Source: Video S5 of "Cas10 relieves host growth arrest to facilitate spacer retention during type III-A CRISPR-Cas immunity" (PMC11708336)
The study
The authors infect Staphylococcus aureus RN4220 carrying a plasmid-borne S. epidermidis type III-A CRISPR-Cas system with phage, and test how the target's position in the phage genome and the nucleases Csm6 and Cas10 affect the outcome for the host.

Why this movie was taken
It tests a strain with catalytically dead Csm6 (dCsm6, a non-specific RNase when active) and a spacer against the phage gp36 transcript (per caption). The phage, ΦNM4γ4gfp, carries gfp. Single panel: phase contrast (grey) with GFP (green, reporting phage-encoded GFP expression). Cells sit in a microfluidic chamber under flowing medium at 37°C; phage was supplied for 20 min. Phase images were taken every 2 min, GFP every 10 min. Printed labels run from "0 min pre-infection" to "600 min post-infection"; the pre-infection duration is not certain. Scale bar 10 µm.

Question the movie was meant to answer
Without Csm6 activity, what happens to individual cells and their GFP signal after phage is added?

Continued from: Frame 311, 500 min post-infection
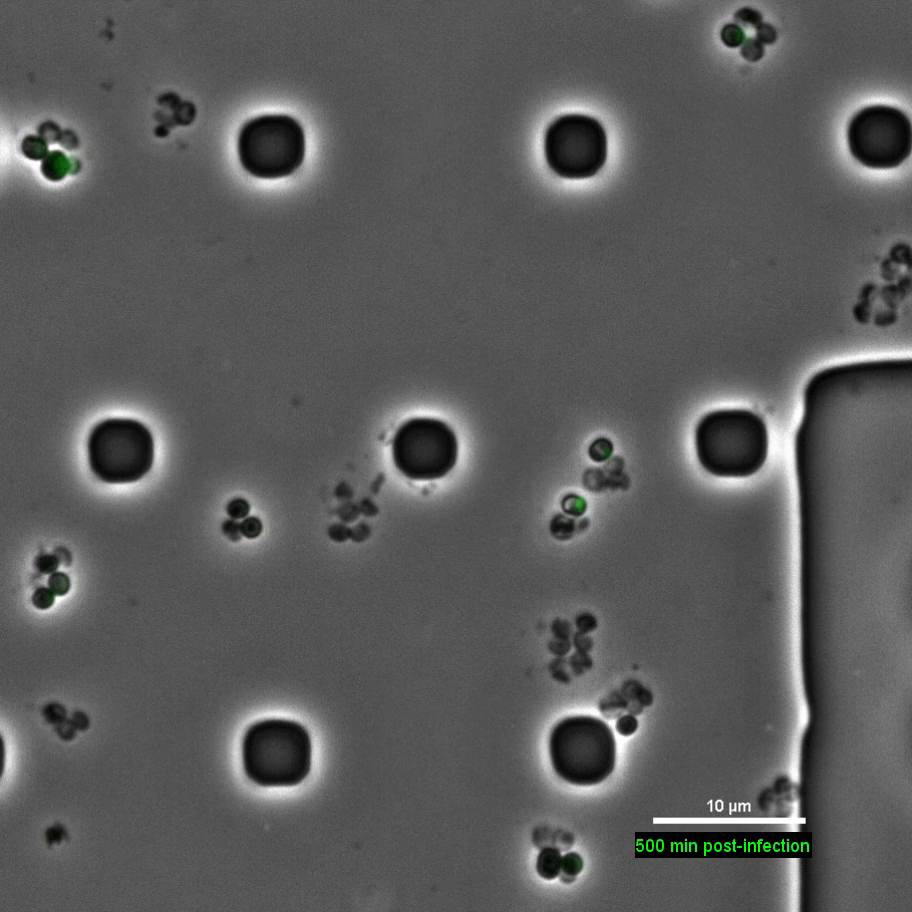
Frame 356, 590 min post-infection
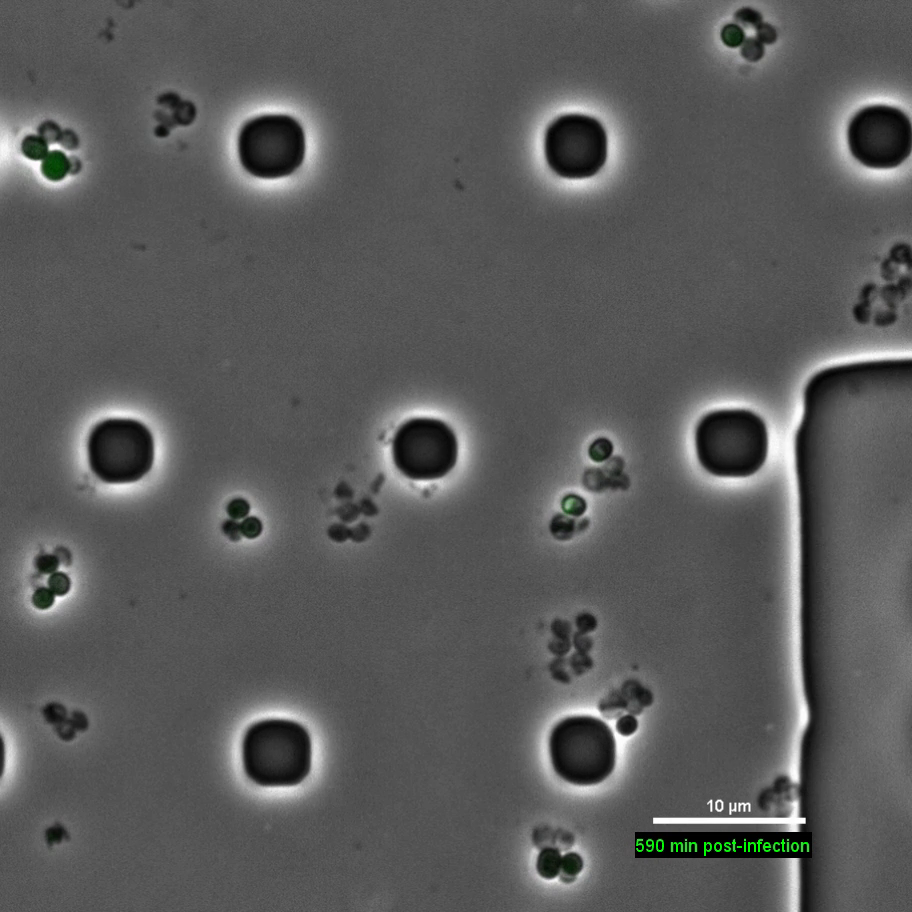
The surviving infected cocci remain arrested at almost ten hours. Over these 90 minutes none bursts, divides or visibly enlarges, and the GFP-dark coccus by the lower pillar stays intact but single. In this field, then, defence without Csm6 activity leaves mostly lysed remnants and a few non-growing cells, with no recovering lineage. Dense bodies show that the envelopes hold, not that the cells are alive.

Phage-encoded GFP keeps falling slowly, by roughly a fifth to a third in the cells that are still clearly positive, including the brighter far upper-left sister. That sister is filled evenly once the channels realign, so its loss is gradual and not a one-sided leak. Two cells of the small trio look slightly positive at 590 min, but their signal has come and gone at this low level, so it is not good evidence of renewed phage expression.

In the lower central-right cell, GFP still fills the pale half and stays weak in the dark half, as expected if the septum had closed before infection or expression began on one side only. The cause of the arrest, failed phage cycle or Cas10 damage, remains unresolved.

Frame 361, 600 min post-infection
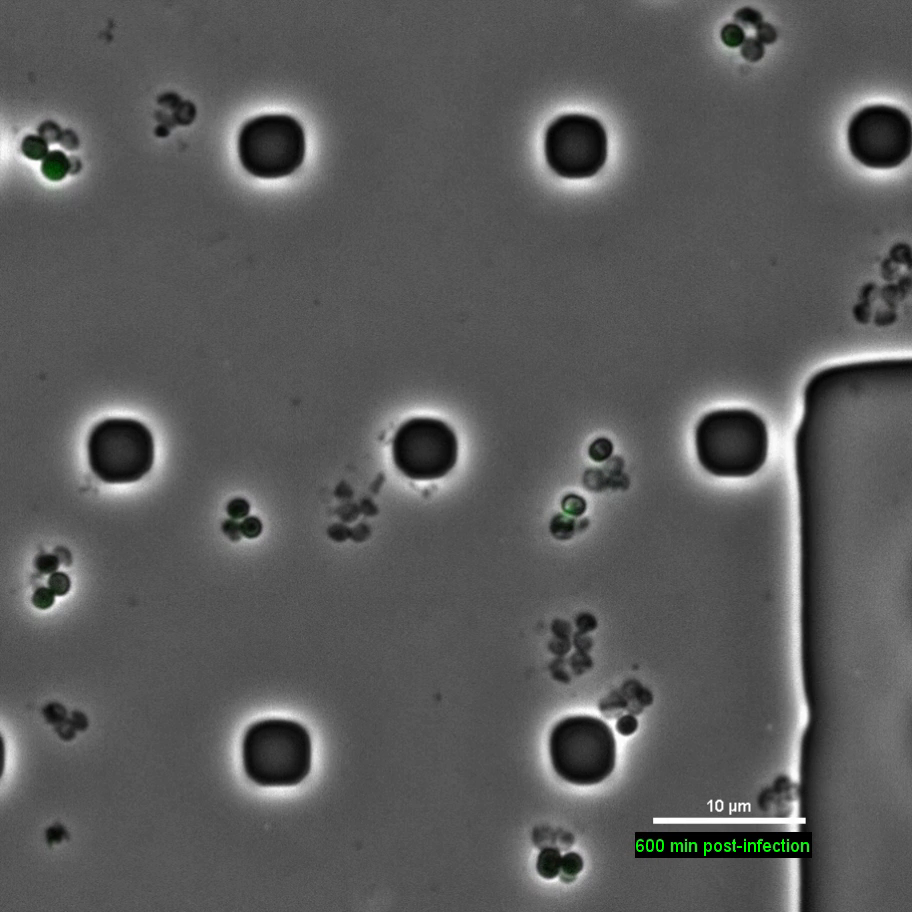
The surviving infected cocci end the movie still arrested: in these last ten minutes none bursts, divides or enlarges, and the GFP-dark coccus beside the lower pillar stays dense and single. The faint signals in the debris clump and the small trio flicker within their usual range, so they do not show renewed phage expression. In the lower central-right cell, GFP seems to shift to one edge again as the channels misalign.

Across the whole movie, most cocci expressed phage GFP within about half an hour, and most of those lysed from roughly one hour onward. Eleven GFP-positive cells neither lysed nor resumed growth. CRISPR without Csm6 therefore did not visibly rescue any infected cell here. Cas10 may have stopped the phage in the survivors, but a failed lytic cycle in dying cells fits equally well. This field alone cannot attribute the outcome to lost Csm6 activity; that needs comparison with the same spacer and working Csm6.

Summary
*S. aureus* cocci used a type III-A Cas10-Csm complex that recognises phage transcripts, so defence could begin only after phage transcription. With Csm6 dead, it could still cut target RNA and activate Cas10. Before infection, cells left lag and divided slowly and out of step, from nine pairs plus a few singles to about 48 cells by 110 min. After phage arrived, division continued to about 63 cells while GFP appeared faintly by 18 min and clearly in roughly 55 cells by 26 min; division nearly ceased by 38 min. From about 58 min, infected cells abruptly lost GFP and dense cytoplasm, consistent with holin and endolysin opening the envelope. Lysis peaked around 68–86 min, slowed by 116 and ended by about 168 min, after some 45 cells had burst. Eleven GFP-positive cells kept their bodies but did not divide, and their GFP faded to 600 min. Of seven cells without clear GFP at 38 min, one gained GFP late, about four collapsed without ever glowing clearly, and two stayed dense but never divided.

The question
Without Csm6 activity, most individual cells expressed phage GFP strongly, then stopped dividing, and most lysed; a minority stayed intact, arrested and slowly fading. None visibly resumed growth. The movie answers this clearly for cell fate: 18–38 min shows expression, 58–168 min lysis, and the rest the arrested remainder. Companion movies, taken at their captions, support a need for Csm6 with this late target: with spc36 and either working Csm6 or Cas10 lacking its DNase, GFP stays weaker and later and the cells overgrow the field. Csm6-dead cells with spc15 also overgrow, whereas with spc47 they turn strongly GFP-positive and do not. These are single fields with different cell densities and possibly display scales, and the uncertain spacer still limits conclusions about target position. Fading GFP does not prove phage clearance, and intact bodies do not prove viability.

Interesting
1. The upper central-right coccus gained GFP late, from about an hour, on one side of its septum, kept that level until about 300 min while other survivors faded, and never burst. I am fairly sure of this. Its gain began within minutes of its neighbour bursting, probably too soon for a second infection, so slow expression from the first exposure is likelier. Washing or antiserum after the first exposure would test it.

2. In both central-right survivors, GFP stayed on the same side of the septum for hours whenever the channels were aligned. Free GFP would mix within seconds, so I think the septum had sealed and the two sister compartments had different infection fates. A membrane or septum dye, or bleaching one half, would settle it.

3. Several GFP-dark cocci collapsed among lysed neighbours, while the dense one beside the lower pillar neither divided nor lysed through 600 min. The collapsed cells may have been infected with little GFP or opened from outside by released endolysin; the survivor may have cleared phage at the cost of DNA damage, or been dormant or dead. The fates are clear; the causes are guesses. Labelled phage DNA, a viability dye and a DNA-damage reporter would separate them.

